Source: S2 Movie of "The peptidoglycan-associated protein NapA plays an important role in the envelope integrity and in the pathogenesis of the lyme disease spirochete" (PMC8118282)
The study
The authors examine NapA, a protein of the Lyme disease bacterium Borrelia burgdorferi, and its relation to the bacterial cell wall (peptidoglycan). One part tests how human neutrophil-like cells move when offered different peptidoglycan preparations in a microfluidic chip.

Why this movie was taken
It is one of the control conditions of that assay; no bacterial material is present. HL-60 cells differentiated with DMSO into a neutrophil-like state (dHL-60), stained with Hoechst (blue, DNA), are loaded in the central vertical chamber. Ladder-like migration channels (10 µm wide and 10 µm tall) connect it to two reservoirs: culture media alone (left, labelled Media) and leukotriene B4 (right, labelled LTB4; 10 nM in the caption, 100 nM in the methods and figure legend). Blue fluorescence is overlaid on a grey transmitted-light image. 10X objective, 37°C, 5% CO2; images every 2 min for 5 h. No clock is printed. The scale bar is unlabelled; it is 500 µm in the paper's still image of this device.

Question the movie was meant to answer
Do the cells leave the central chamber, and if so, to which side, how many, and how do they move in the channels?

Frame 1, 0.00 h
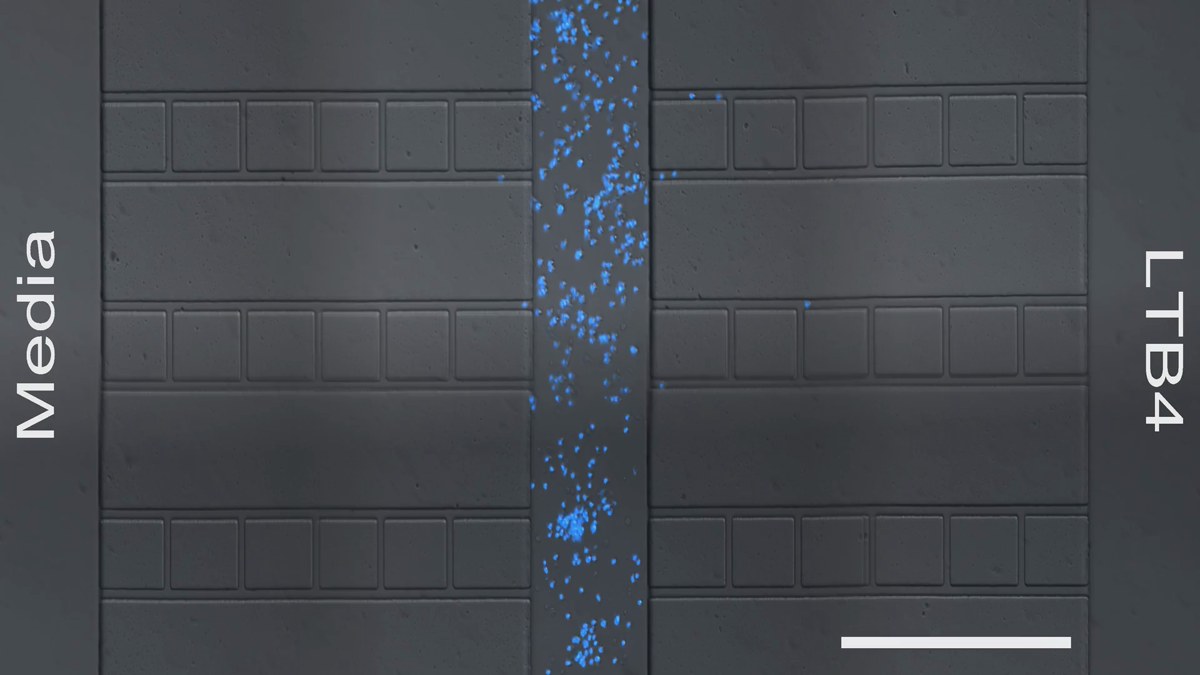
The dHL-60 cells stand in for human neutrophils, which crawl toward sites of infection by reading chemical gradients. From other work, LTB4 binds BLT1, a Gi-coupled receptor (PMC8894450), and stronger signalling on the side facing the source drives actin polymerisation there, while myosin contracts the rear. The channels confine cells to files, and each ladder rung offers a change of path. Against the scale bar the rails look nearer 20 µm across than the stated 10 µm, with narrower rungs, so a slow cell may delay those behind without fully blocking them. With media on one side and LTB4 on the other, the device separates directed migration from random wandering. It also shows how the cells respond to a host attractant without any peptidoglycan.

Nearly all the Hoechst-stained nuclei are still in the central chamber, spread as single cells and loose groups, with one dense cluster lower down; whether that is adhesion or uneven loading cannot be told yet. About six cells are already in the channels on the LTB4 side, one roughly 350 µm in, against about two near the entrances on the media side. This may be early chemotaxis, but loading flow could have pushed them in, and one frame shows no movement. The LTB4 gradient itself is invisible, so its shape must be inferred from what the cells do next.

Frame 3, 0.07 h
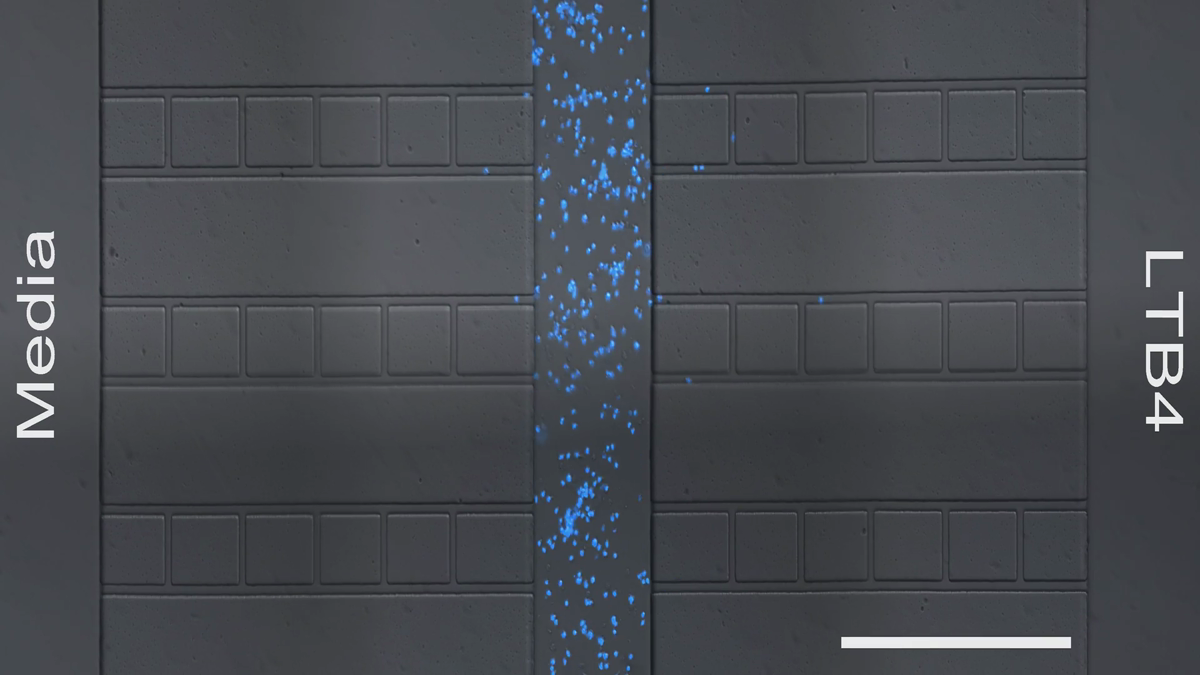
The dHL-60 cells already in the channels are crawling outward on both sides, faster and in greater number toward LTB4. All six on that side have advanced, by roughly 30 to 130 µm in 4 min (about 7 to 30 µm/min), and a seventh has entered. One turned from its rail into the first rung and kept going, and a trailing cell closed in on the one ahead. Such differing speeds and the turn are hard to explain by a common flow, so most of this is probably active actomyosin-driven migration, although leftover loading flow could still add to it.

On the media side, two cells moved outward by about 20 and 35 µm and a third has reached an entrance, so LTB4 attraction alone does not explain every exit. Random motility or weak outward flow could.

In the chamber, cells rearranged and the dense cluster loosened, which argues against firm cell-cell adhesion; crawling, settling and fluid movement cannot yet be separated there.

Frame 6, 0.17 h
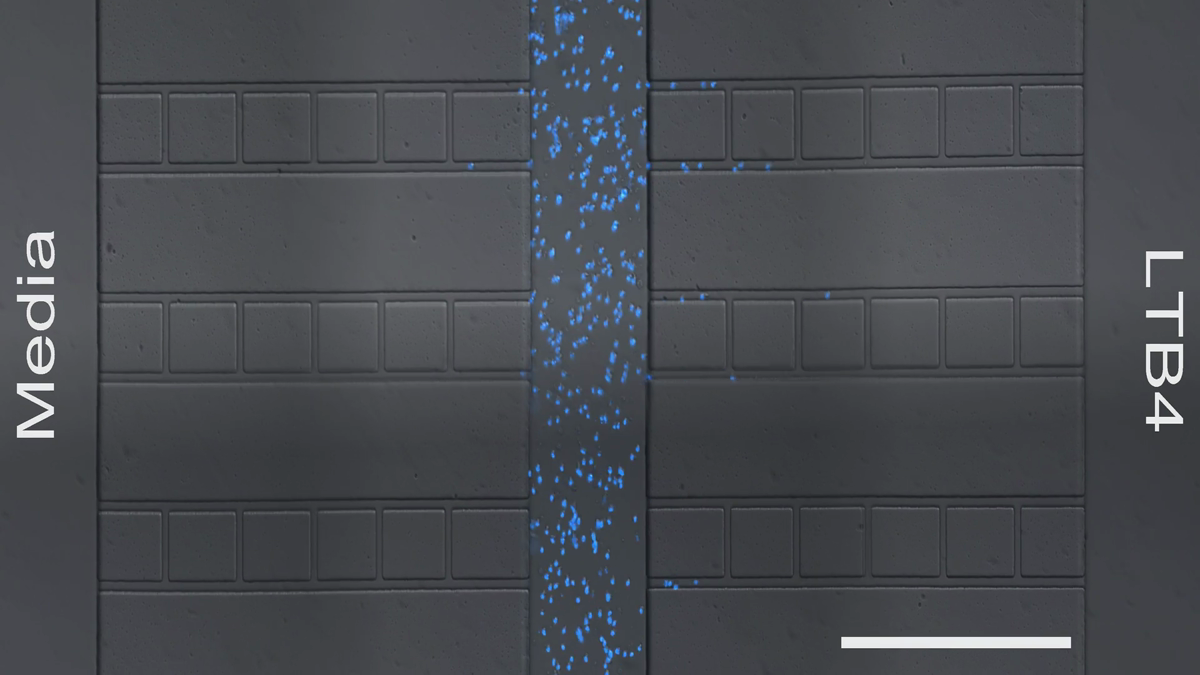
The dHL-60 cells now show a directional bias: they persist toward LTB4 but turn back on the media side. In 6 min the LTB4-side count rises from seven to about 15, including three cells entering the lowest ladder almost together. On the media side, one cell slows to a near halt about 130 µm in. Another enters by roughly 70 µm and is then back at the entrance, and a third also seems to have returned to the chamber. These reversals weaken my earlier idea that steady outward flow drives the media-side exits; exploratory crawling without a sustaining gradient fits better.

Toward LTB4, several cells cover about 15–25 µm/min, but the deepest manages only about 4 µm/min. In the top ladder, a nearly stalled cell is caught by those behind. The cell in the rung probably crossed to the other rail and resumed its outward course, consistent with steering by BLT1. Cell-to-cell differences in polarity or receptor signalling may explain the uneven pace. Most cells remain in the chamber.

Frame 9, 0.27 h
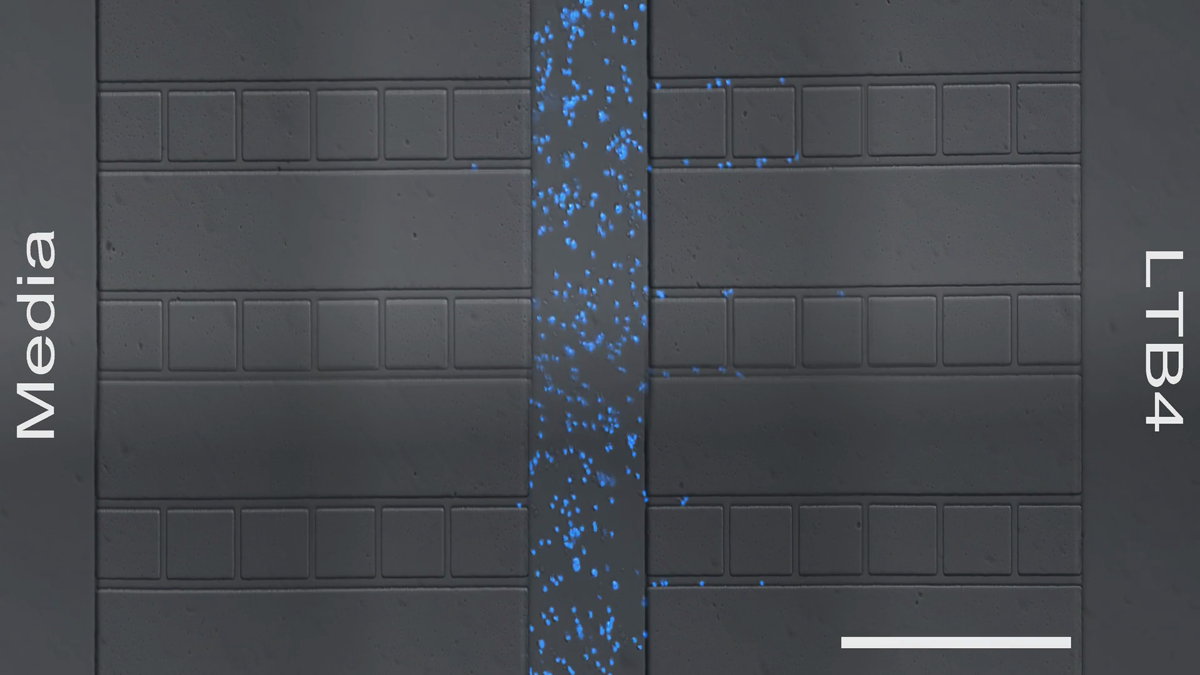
The dHL-60 cells are now being recruited steadily toward LTB4: in 6 min the number in those channels rises from about 15 to 25 or more, with cells in both rails of all three ladders. The media side holds one near-stationary cell, plus one at an entrance; the others seen at entrances are gone, so exploration there still is not sustained.

In separate ladders, two front cells cover about 145–155 µm (roughly 25 µm/min), while the deepest cell still manages only 4 µm/min and another leader about 3 µm/min as newcomers close in behind. That favours cell-intrinsic differences in polarity or adhesion over bulk flow. Confinement probably turns slow leaders into partial obstacles, though followers may also be attracted by LTB4 that neutrophils release, a relay known from other work and untested here.

In the top ladder, one leader pauses, advances and reaches a rung opening, apparently starting to turn in. The chamber remains densely populated, so those recruited are a small minority.

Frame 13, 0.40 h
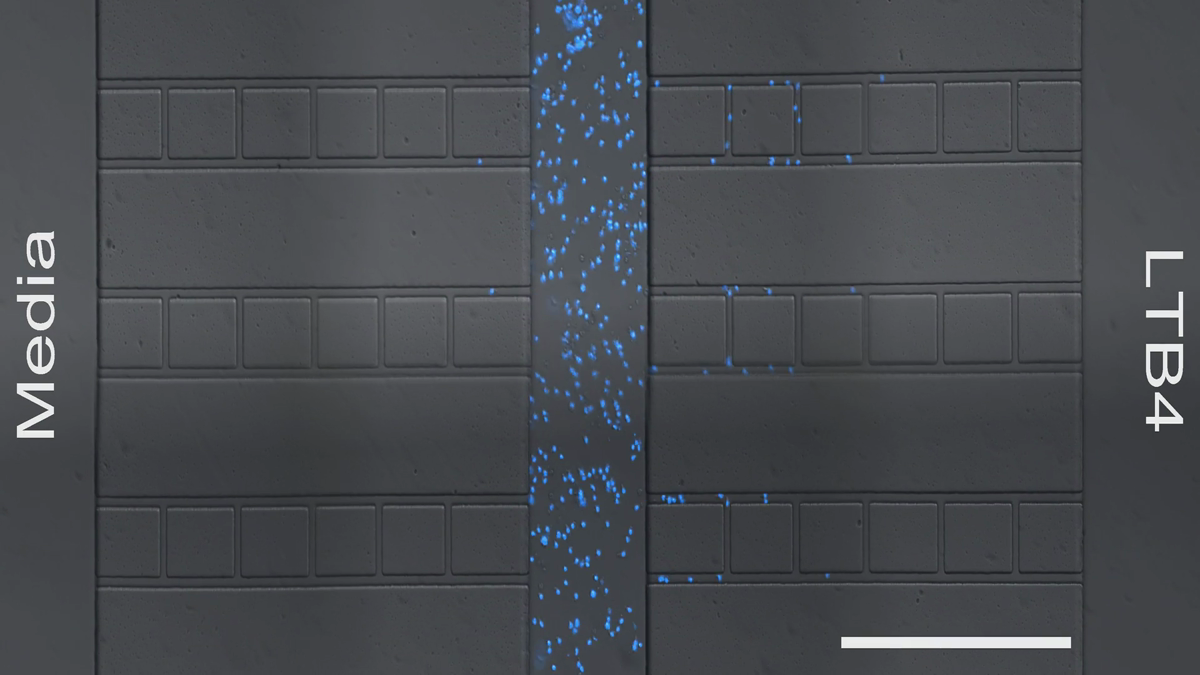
Recruitment of dHL-60 cells toward LTB4 is still building, with roughly 40 now in those channels, up from about 25. Many have begun using the rungs. These lie across the expected gradient, so a cell inside one should get little guidance and probably follows its existing polarity or the space left by neighbours. In the top ladder, two cells climb the second rung from the lower rail, then seem to back away as others converge on its far end. Others enter the first rung from the opposite rail. Such opposing traffic further weakens bulk flow as the driver.

The detour costs progress: a follower passes the rung opening and takes the lead on that rail at about 25 µm/min. On the opposite rail, a cell covers about 215 µm in 8 min and is now the deepest, overtaking in distance the slow middle-ladder leader, still near 4 µm/min.

On the media side, the near-stationary cell drifts slightly back toward the chamber and the cell at the entrance is gone. One newcomer enters by about 85 µm, so brief motility does not require climbing toward the LTB4 source.

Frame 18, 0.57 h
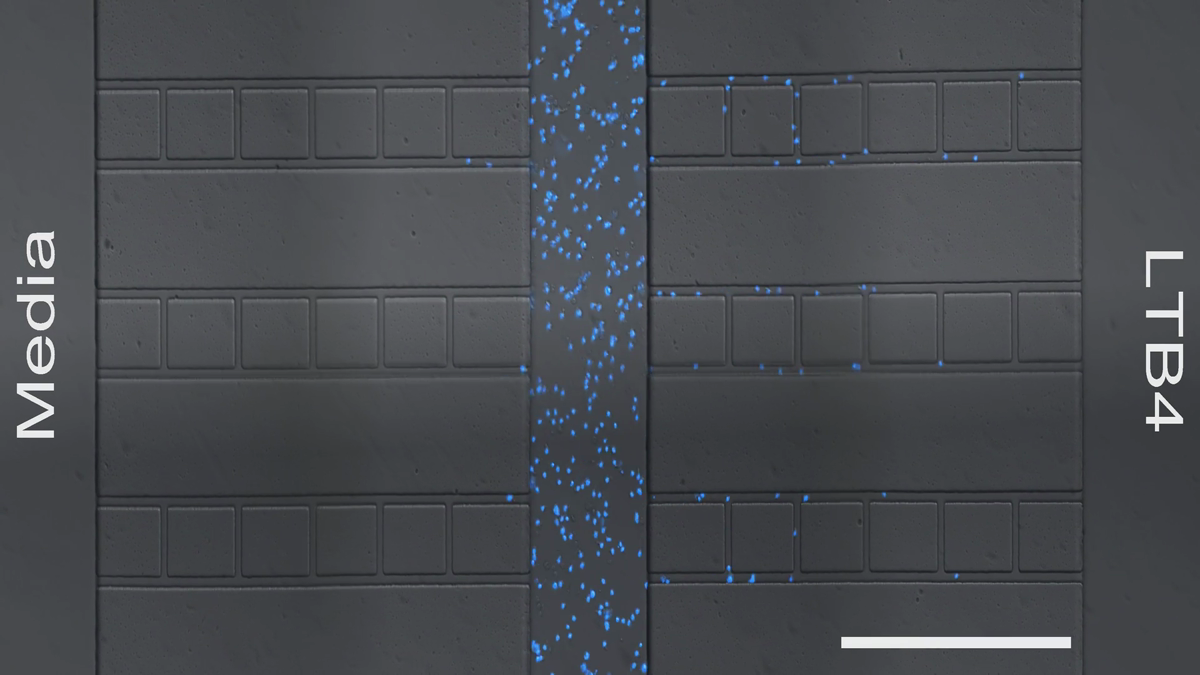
The leading dHL-60 cells have settled into persistent, directed migration, and the deepest is now about 810 µm along a roughly 940 µm channel. Five leaders on separate rails each cover about 260–325 µm in 10 min (26–32 µm/min), and the deepest advances almost equally every 2 min. Such steadiness implies a stable actin front and contracting rear. It shows no sign of slowing as LTB4 presumably rises, so BLT1 is probably not yet saturated or desensitised enough to erase guidance.

The slow middle-ladder leader keeps to about 4 µm/min, and followers have now caught it, as expected if its slowness is intrinsic. About 50 cells occupy these channels, up from about 40, and one crosses a rung in the lower ladder between rails in about 4 min.

On the media side, the earlier newcomer returns to the chamber and the long-resident cell stays parked. Another enters, nearly touches it, then backs off, so exploration there remains unsustained.

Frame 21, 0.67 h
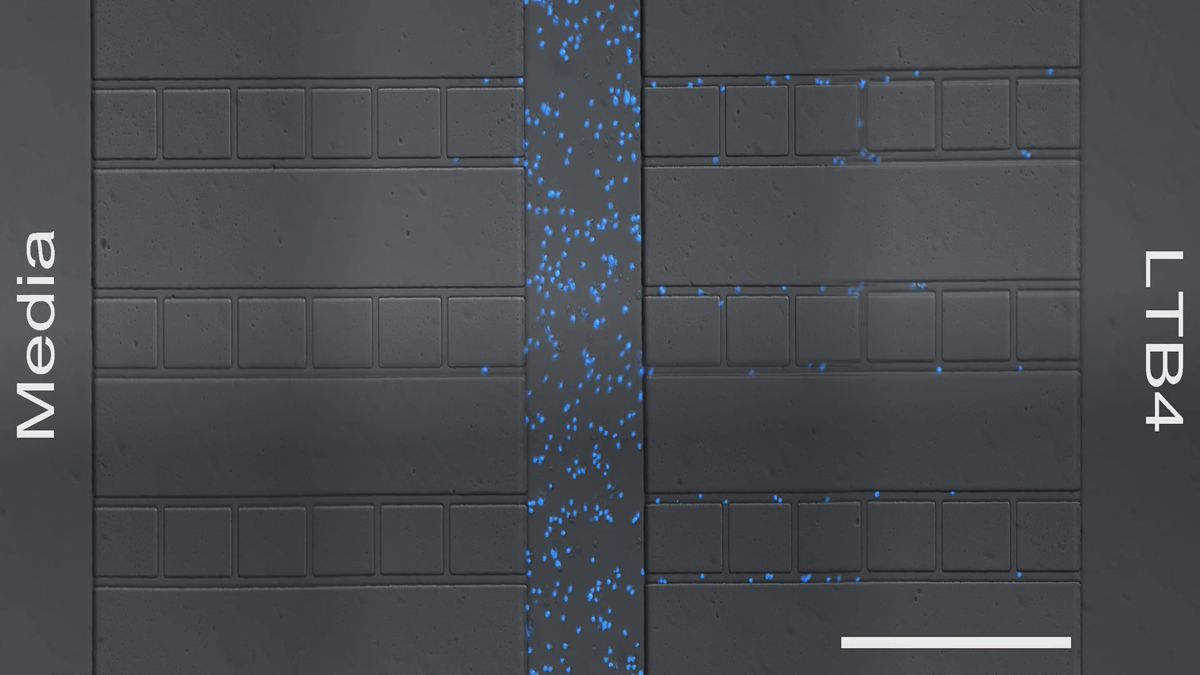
Attraction still holds the dHL-60 front on course, but it now stalls in places near the LTB4 reservoir. The deepest cell gains only about 70 µm in 6 min, stepping back slightly before resuming at roughly 890 µm. In the opposite rail, a leader lingers at the last rung opening until its follower catches up. Receptor desensitisation, a flatter gradient near the source, or a polarity reset could explain this; leaders farther back still make 24–32 µm/min. No exit into the reservoir is evident.

In the middle ladder, the slow leader's group has advanced together at about 20 µm/min, so my view of its slowness as fixed and intrinsic was too strong. Of two neighbours on the other rail, one runs ahead while the other apparently crosses a rung.

Roughly 55–60 cells occupy these channels. On the media side, one cell enters about 100 µm and returns, and another runs about 80 µm in but slows to a near halt. A third has just entered and gains about 35 µm every 2 min to about 85 µm, so exploration continues with very unequal persistence.

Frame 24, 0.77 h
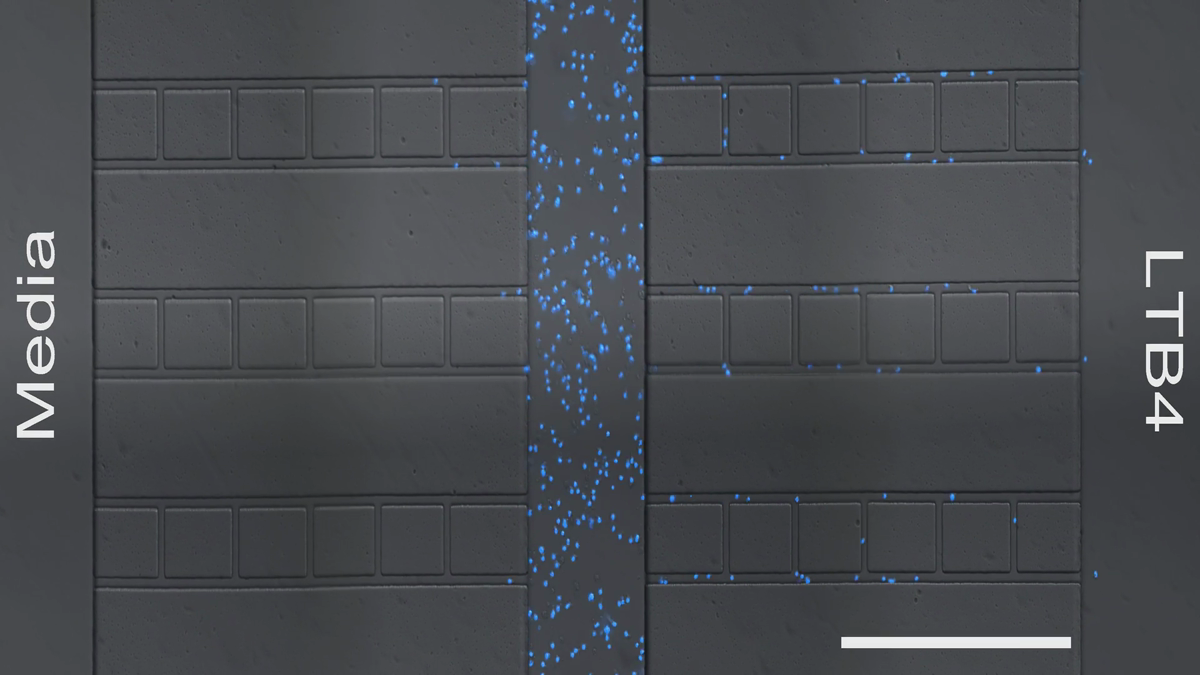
The first dHL-60 cells have completed the journey and emerged into the LTB4 reservoir. Four nuclei now lie just beyond three rail exits, including the former leader and follower that had paused at the last rung, after final runs at about 24–27 µm/min. The earlier stalls near the source were therefore temporary, which weakens desensitisation or gradient loss as an arrest. The deepest cell reached its exit, lingered, then vanished from view, probably leaving focus or being carried off in the deeper reservoir. Three emerged cells barely move past the exit at first, perhaps because confinement ends and LTB4 becomes more uniform.

The channels still hold roughly 55–60 cells, so new entries approximately replace those leaving. Routing stays imperfect: a lower-ladder leader turns into the last rung near its goal, and three cells file through the top ladder's first rung.

On the media side, one cell continues outward at about 18 µm/min, nearly 200 µm in, while another returns and several more probe entrances. Motility there can therefore persist without an LTB4 source ahead.

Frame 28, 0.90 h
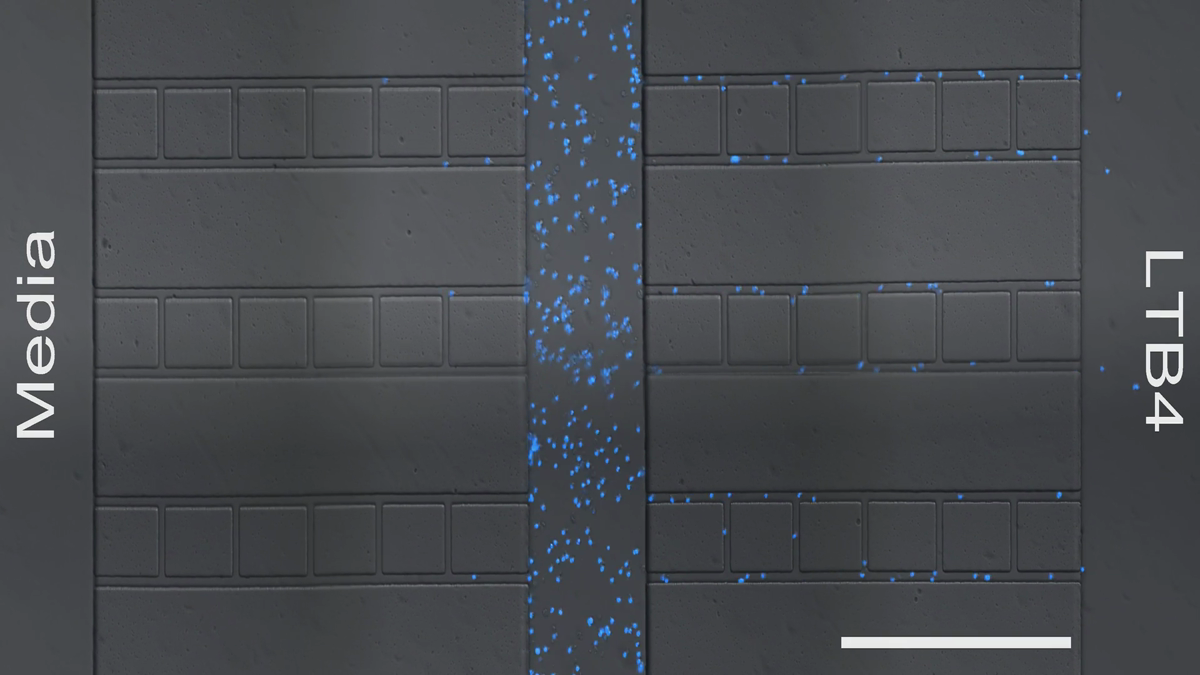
The dHL-60 cells that have reached the LTB4 reservoir no longer share a heading, as expected if directional information fades beyond the exits. One of the top-ladder pair creeps along the reservoir wall and its partner outward, each at about 5 µm/min; a middle-ladder cell runs roughly 130 µm onward, while the lower-ladder cell backs up to its exit. A blurred nucleus near the top exit sharpens, so the missing leader was more likely out of focus than carried off.

Recruitment persists: about 65–70 cells occupy these channels and new leaders are near or at several exits. The lower-ladder leader crosses its rung and resumes outward, so the detour did not abolish guidance.

On the media side, three cells on separate rails now advance steadily at about 10–14 µm/min, one reaching 300 µm, while a neighbour barely moves. I therefore understated persistence there. Confinement probably stabilises polarity, and LTB4 reaching the chamber could raise motility; the unequal speeds argue against shared flow.

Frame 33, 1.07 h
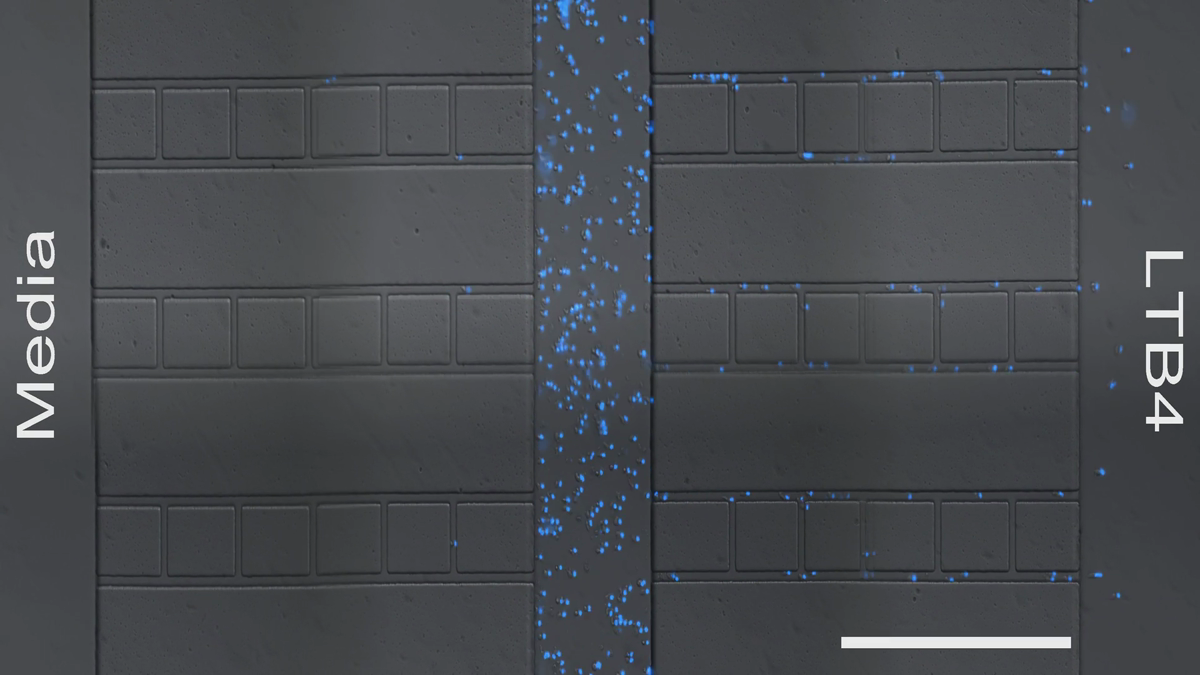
The dHL-60 cells are now accumulating in the LTB4 reservoir: about 15 nuclei lie beyond the exits, up from about six, while the channels still hold 65–70. Entry therefore keeps pace with emergence, and the chamber is not obviously depleted. Outside, several cells stay close to the reservoir wall and others spread outward, consistent with weak guidance once confinement and gradient end.

In the top ladder, five or six cells enter one rail nearly together and run as a tight file at about 30 µm/min. Shared guidance or the unproven LTB4 relay could produce this. A large, bright nuclear signal, perhaps two cells, advances more slowly at about 14 µm/min.

My last note overstated media-side persistence. One cell continues at about 13 µm/min to roughly 440 µm, but another turns back after about 210 µm, a neighbour returns to the chamber, and a third turns into a rung and stalls. Polarity there seems easily lost without a sustaining gradient.

